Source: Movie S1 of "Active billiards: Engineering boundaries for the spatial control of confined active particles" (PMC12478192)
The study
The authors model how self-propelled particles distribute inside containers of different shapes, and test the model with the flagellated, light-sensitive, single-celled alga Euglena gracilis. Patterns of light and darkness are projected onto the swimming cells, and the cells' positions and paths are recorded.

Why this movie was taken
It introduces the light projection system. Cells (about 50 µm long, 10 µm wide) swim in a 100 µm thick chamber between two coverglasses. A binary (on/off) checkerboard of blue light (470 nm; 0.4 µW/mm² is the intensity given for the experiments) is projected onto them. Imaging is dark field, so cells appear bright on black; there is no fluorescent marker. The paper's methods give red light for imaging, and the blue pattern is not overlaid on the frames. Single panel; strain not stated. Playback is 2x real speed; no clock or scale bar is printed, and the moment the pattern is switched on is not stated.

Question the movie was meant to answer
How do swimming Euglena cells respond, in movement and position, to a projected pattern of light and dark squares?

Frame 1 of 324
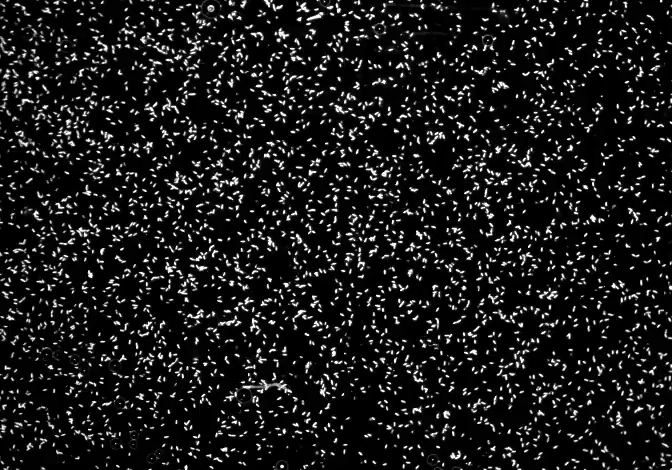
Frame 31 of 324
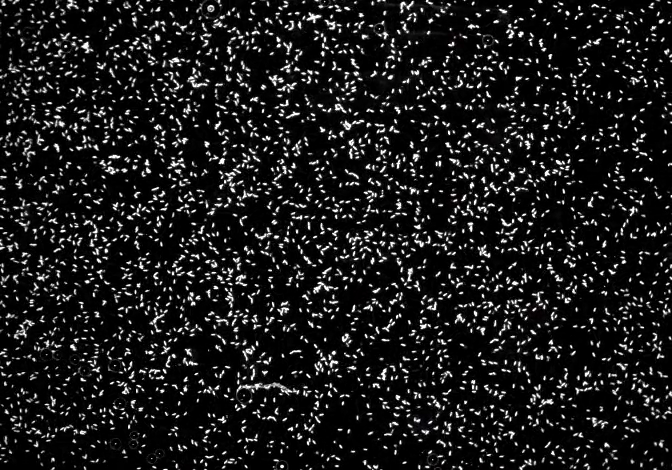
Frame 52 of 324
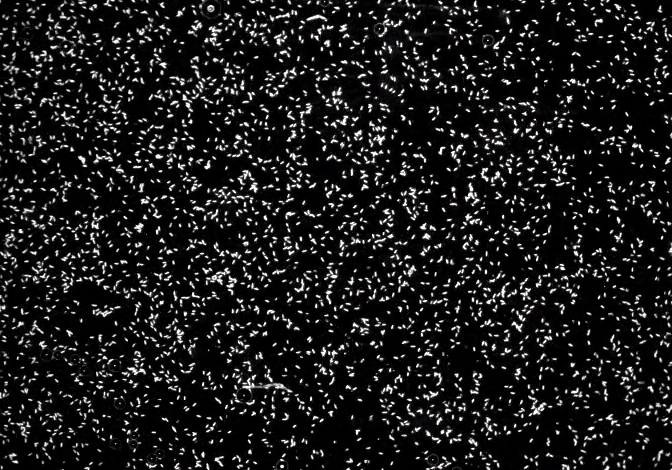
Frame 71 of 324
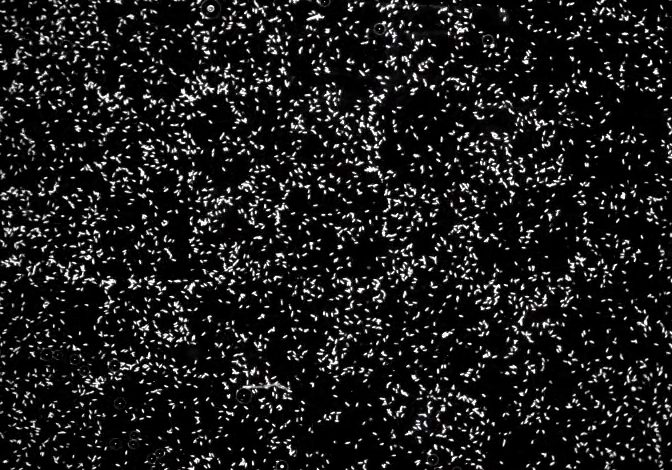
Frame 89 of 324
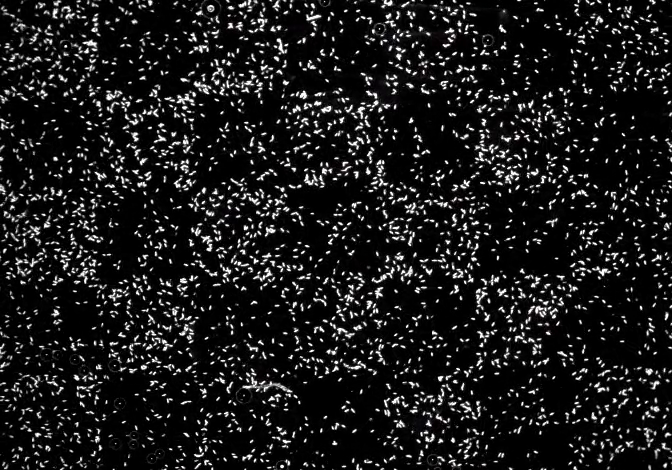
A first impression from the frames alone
Speed responds at once, but sorting starts about 20 frames later. According to the tracking in the notes, cells in alternate squares slow by about 15% near frame 5 without turning more sharply, and most of the loss is recovered by frame 50-60. The two sets of squares keep equal numbers until about frame 26. To the eye, frames 10-31 still look unsorted. If the pattern came on near frame 5, cells already crossing borders in that window were not being turned back effectively. One sensor with a fixed step-down response should bias border crossings from the start. The delay could mean that cells must first adapt to the light before a fall in light triggers turning, or that slowing and turning use different pathways. A simple build-up time is the main rival: cells cover only about 0.1 body length per frame, so a bias acting only at borders changes square counts slowly.

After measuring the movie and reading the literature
Euglena turn back only after seconds of light
In one recording, Euglena in newly lit squares slow within a few frames, but of 74 exits from the light in the first 16 or so frames only 13 were followed by a quick return, no more than for cells crossing the other way; the turn-back reflex that later traps them builds up over the next 20-40 frames, for a reason that this movie cannot settle.

Weak light traps Euglena through a step-down reflex: a cell that leaves the light turns until it heads back in. This movie catches the moment a light pattern appears, which the paper does not analyse. It is one recording, and why the response develops as it does cannot be settled here: no projector log, no pre-illumination test and no second switch-on exist.

Using the late distribution as a mask, cells in both sets of squares swim equally fast until frame 4. From frame 5 those in lit squares slow, to 80% of dark-square speed at frames 10-13, then recover with a half-time near 17 frames. They do not turn more. Reversed and restarted tracking and raw frame differences agree. The first reader's 15% was low. Switch-on near frame 5 is inferred from behaviour.

Sorting does not lag merely because cells take time to accumulate. Only 13 of 74 exits at frames 7-21 returned to light within 15 frames, as rarely as inward-crossing controls turned back. In frames 5-12 there was one reversal in 236 cell-frames. The turning hazard then rises from 0.02 to 0.18 per frame after frame 51, and reversal within 12 frames from 0.05 (n=20) to 0.93 (n=95), while inward crossings stay low. Drift back toward light outside the border begins near frame 20-25.

Light adaptation is my leading explanation, at about even odds. Experienced cells that re-enter light briefly still turn on leaving, so the state seems to persist. The direct test is weak. Cells tracked in the dark from the start and then briefly lit returned in 9 of 22 cases, below the 0.73 of recently lit cells (n=135) but close to the 23 of 42 for other long-dark cells. Other results also count against it. Cells that left before frame 18 began turning near frames 27-31, already in the dark. Late first entry into light gave weak slowing or none. Dark-square speed rose slightly at onset. A slow response latency, a refractory period after the step-up, or a projector that settled over the first seconds could each contribute.

The first reader's claim of separate pathways for slowing and turning is untested; one sensor could do both. The other three movies showed no switch-on in the frames viewed. The nearest paper opened describes low-light step-down turning and slow relaxation in held cells. What remains is the fast turn-free slowing and the delayed onset of turning in free cells. Older Euglena work was not reachable and may contain it.

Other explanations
1. Accumulation time with a constant border bias. FOR: counts must lag. AGAINST: turn-back per crossing itself rises from control level (13/74) to 0.76-0.93, and border drift starts only near frame 20-25. Probability 0.03.
2. Stimulus change: intensity or contrast ramps or settles up to about frame 30, or dim uniform light preceded the pattern. FOR: no log, pattern invisible; early exiters turn near frames 27-31 while already in the dark; dark-square speed shifts at 5-7; slowing is weak or absent at late first entry. AGAINST: slowing is complete by frame 10; naive late cells return somewhat less. Probability 0.25.
3. Refractoriness: the step-up response blocks turning, one sensor. FOR: slowing and missing turns fade over overlapping windows. AGAINST: turn hazard goes on rising (0.11 at frames 41-50, 0.18 after 51) once speed is mostly back. Probability 0.2.
4. Tracking or encoding artefact. AGAINST: reversed, restarted and tracking-free measures agree; inward crossings are a control. Probability 0.02.

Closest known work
Nearest, PMC11588070 (opened): E. gracilis held at low light turns mainly on step-down, keeps a swimming beat on step-up, and relaxes over ~100 s. Same: low-light step-down rule, no turning on step-up. What is left: a fast turn-free slowing of free cells at weak light onset, and step-down turning absent at first and built up over seconds; neither is in the passages read.
PMC5325543 (opened): strong blue light (20 mW/cm2, about 500x) lowers motion by on-site rotation or tumbling, freezing at light-off, hours-long adaptation. Differs in intensity, motion type, time scale.
PMC5199022 and PMC9986316 (not opened, abstracts only): flux in light gradients; long orbits in patterned light.
PMC12478192 (source, opened): steady-state scattering.
Classic Euglena photophobic papers lie mostly outside the open collection and were not checked; step-down adaptation may well be described there.

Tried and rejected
First tracker gave short tracks; a gap-closing tracker was used for crossings. Current light dwell as the whole explanation: rejected, late short-dwell exits turn. Body rounding or stopped cells as cause of slowing: aspect ratio nearly unchanged, whole speed distribution shifts. Timing the switch-on from blue leak in the background: none visible. Step-up slowing at individual late entries: weak or absent, and confounded by selection before entry. Six literature searches found no match.

